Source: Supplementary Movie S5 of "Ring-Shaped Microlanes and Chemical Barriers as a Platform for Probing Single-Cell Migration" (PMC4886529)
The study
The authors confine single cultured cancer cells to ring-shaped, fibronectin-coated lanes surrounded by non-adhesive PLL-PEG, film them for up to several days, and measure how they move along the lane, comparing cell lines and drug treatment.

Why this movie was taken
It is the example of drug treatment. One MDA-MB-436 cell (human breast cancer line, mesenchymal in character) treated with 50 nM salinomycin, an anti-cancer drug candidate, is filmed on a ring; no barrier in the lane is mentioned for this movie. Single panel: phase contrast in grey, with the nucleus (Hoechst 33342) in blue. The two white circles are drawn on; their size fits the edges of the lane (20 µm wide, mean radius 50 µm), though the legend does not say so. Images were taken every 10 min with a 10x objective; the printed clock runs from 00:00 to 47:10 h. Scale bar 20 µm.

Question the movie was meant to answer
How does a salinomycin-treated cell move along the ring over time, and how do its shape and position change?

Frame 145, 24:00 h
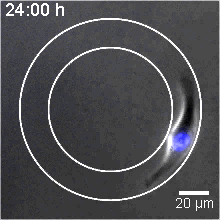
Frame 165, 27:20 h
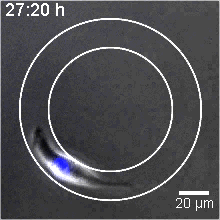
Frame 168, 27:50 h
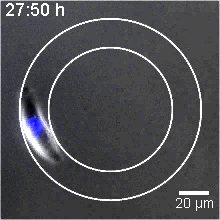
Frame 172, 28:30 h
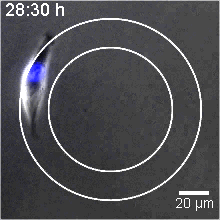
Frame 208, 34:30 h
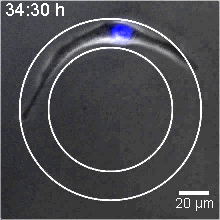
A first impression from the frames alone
Rear snap-in and nuclear travel are separated in time in the long cell, unlike in the short early cell. Seen: the rear collapses by about 70 µm by 25:40, 25 µm at 29:20 and 30 µm at 46:40, while the nucleus moves no more than about 8 µm each time. It then travels tens of µm over the next tens of minutes after the first two; after 46:40 it moves about 17 µm by the end of the movie. In the 22:50-23:20 collapse it moves only about 17 µm against about 70 µm of rear retraction. Before 11:00, smaller releases shifted the nucleus 14-17 µm almost at once. Known: elastic recoil of a cell with a well-coupled nucleus should act within seconds to minutes. Inference: in the stretched state the thin rear process is mechanically isolated from the nucleus, and front-directed actomyosin contraction carries the nucleus later. The apparent change from prompt to delayed response could mark a change in nuclear-cytoskeletal coupling. It could also simply follow from arm length, and 10 min sampling hides fast recoil.

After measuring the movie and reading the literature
Long tail snaps in, nucleus often barely moves
In one drug-treated cancer cell, 4 of 5 sudden retractions of a very long tail moved the nucleus by less than 2 µm within the same 10-minute frame, but whether tail length, prior speed or a change in how the nucleus is held causes this cannot be settled from one cell.

The cell in Movie S5 starts short, stretches for most of a day, then runs round the ring, losing long tails on the way. The first reader proposed that tail and nucleus move together early but separately later, and that nuclear coupling may have changed.

What is seen: among 12 eye-checked late retraction steps in this one cell, 4 of 5 from arms of 55 µm or longer moved the nucleus less than 2 µm in the same frame, against 0 of 7 from shorter arms. The clearest is 25:20-25:30, where the rear loses 42 µm and the nucleus does not move. The lag is about one frame: by 25:40 the nucleus moves 7.8 µm per frame, near the typical run speed of 7.4. At 22:50 there is no delay; the nucleus moves from the first frame. The early contrast is softer than stated, since 1 of 4 early releases completes its 15 µm shift in one frame.

What speaks against a firm cause comes first in weight. Prior speed differs between events. With it held fixed, arm length is borderline (rho -0.59, p 0.058), and shift minus prior speed is not significant (-0.45, p 0.14). Removing the reader's own late events leaves no significant relation (n = 7), and within shorter arms there is none. Two of the events were added by hand after my filter dropped them, and one detected event proved false on viewing. There is no late short-arm release from rest, so arm length and time are confounded for the very comparison the reader made. A change in nuclear coupling is therefore neither shown nor excluded.

My preferred account is geometry plus motility state: a long tail shortens while the body stays attached, and the nucleus then moves at crawling speed. I put this at about one half. That the tail is slack, that adhesions hold the nucleus, or that front contraction carries it is untested; it needs imaging every few seconds, tail cutting and myosin, adhesion or LINC perturbation.

No other movie reliably repeats it. In untreated Movie S1 one step shows no nuclear shift (44:00), but an 80 µm arm gives a prompt 8.4 µm. S2 and S3 traces were unreliable; S4 was not measured. Salinomycin's role is untested.

The source paper tracks nuclei only; Figs 1-4 and S1-S2 show no rear-nucleus timing. The nearest opened work, a review of the same assay (PMC11062138), already describes oscillating rears and weak front-back coupling. What is left is a small event count in one cell.

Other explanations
1. Prior motility state alone, with no role of arm length: about 0.2. For: late steps with nuclear shift 8-11 µm (26:30-26:50, 42:10) occurred when the nucleus already moved 5.8-7.7 µm/frame; arm effect borderline once this is held fixed. Against: one-per-burst partial -0.78, p 0.03; at 29:20 the nucleus slowed during a run.
2. Change with time in nucleus-cytoskeleton coupling (the reader's idea): about 0.15. For: early short-arm releases from near rest give 6-15 µm in one frame; late releases from near rest are only 75 µm (0.0), 73 µm (1.4) and 40 µm (5.2) arms, so there is no late short-arm (<35 µm) release from rest to test it and time and arm length are confounded. Against: the long/short contrast exists within the late phase; no marker.
3. 10 min sampling makes an apparent one-frame lag: about 0.3, may coexist. True lag anywhere from seconds to about 20 min.
4. Front-directed actomyosin contraction carries the nucleus: about 0.3 as a contributing cause, untested.
5. Two-step detachment, nucleus freed only at a second release: about 0.2. Seen at 25:30-25:40 (15 µm second step with first nuclear motion); not at 29:20.
6. Salinomycin: untested (no reliable repeat or contrast), about 0.05.

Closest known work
Nearest that I opened: PMC11062138 (review of mesenchymal migration on 1D micropatterns; matching passages). Same: front, nucleus and back tracked on fibronectin lanes, oscillating rear with steadier front, weak front-back elastic interaction, stick-slip, short cells fast and long cells slow. Left as new: only an event-by-event count of nuclear shift at rear release against tail length, in one cell.
PMC3972233 (glioma nuclei on fibronectin patterns; opened at matching passages); correction PMC4079688 (listing only, not opened): nuclear motion uncoupled from cell centroid in C6, strongly coupled in U87. Differs: oscillation, other cells.
PMC3522601 (Schwann cells; opened at matching passages): leading process pulls the soma through myosin II; nucleus advances as the trailing process gradually retracts. Differs: no snap or lag.
PMC9982589 (tip-nucleus coupling on 1D fibres; abstract only).
Nuclear recoil after local rear detachment is recalled from memory only; search a check did not find it.

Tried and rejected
First mask leaked into background. The first event list (n = 11, fraction rho -0.74) was corrected: f180 is false (tail end does not move) and f203 is real but transient (re-extends at 34:00), both by eye; the filter had wrongly dropped two of the reader's events (f176, f280), now included by hand, a choice that strengthens the correlation. Before including them and without f203: fraction -0.65, p 0.04; shift -0.44, p 0.20; prior speed held fixed -0.39, p 0.29. That list still held the false f180. f284 left out: faint end. Pooling with the early events raises every correlation (n = 16, shift minus prior speed rho -0.82), but it mixes time with arm length. S1 correlation (-0.82) falls to -0.13 at a higher threshold and includes a false event (f235). S2: not significant at the default threshold (-0.57, p 0.08). S3 'long-arm' events are front jumps (-10 µm). No frozen frames. Nuclear area rises 117 to 161 µm², unexplained.

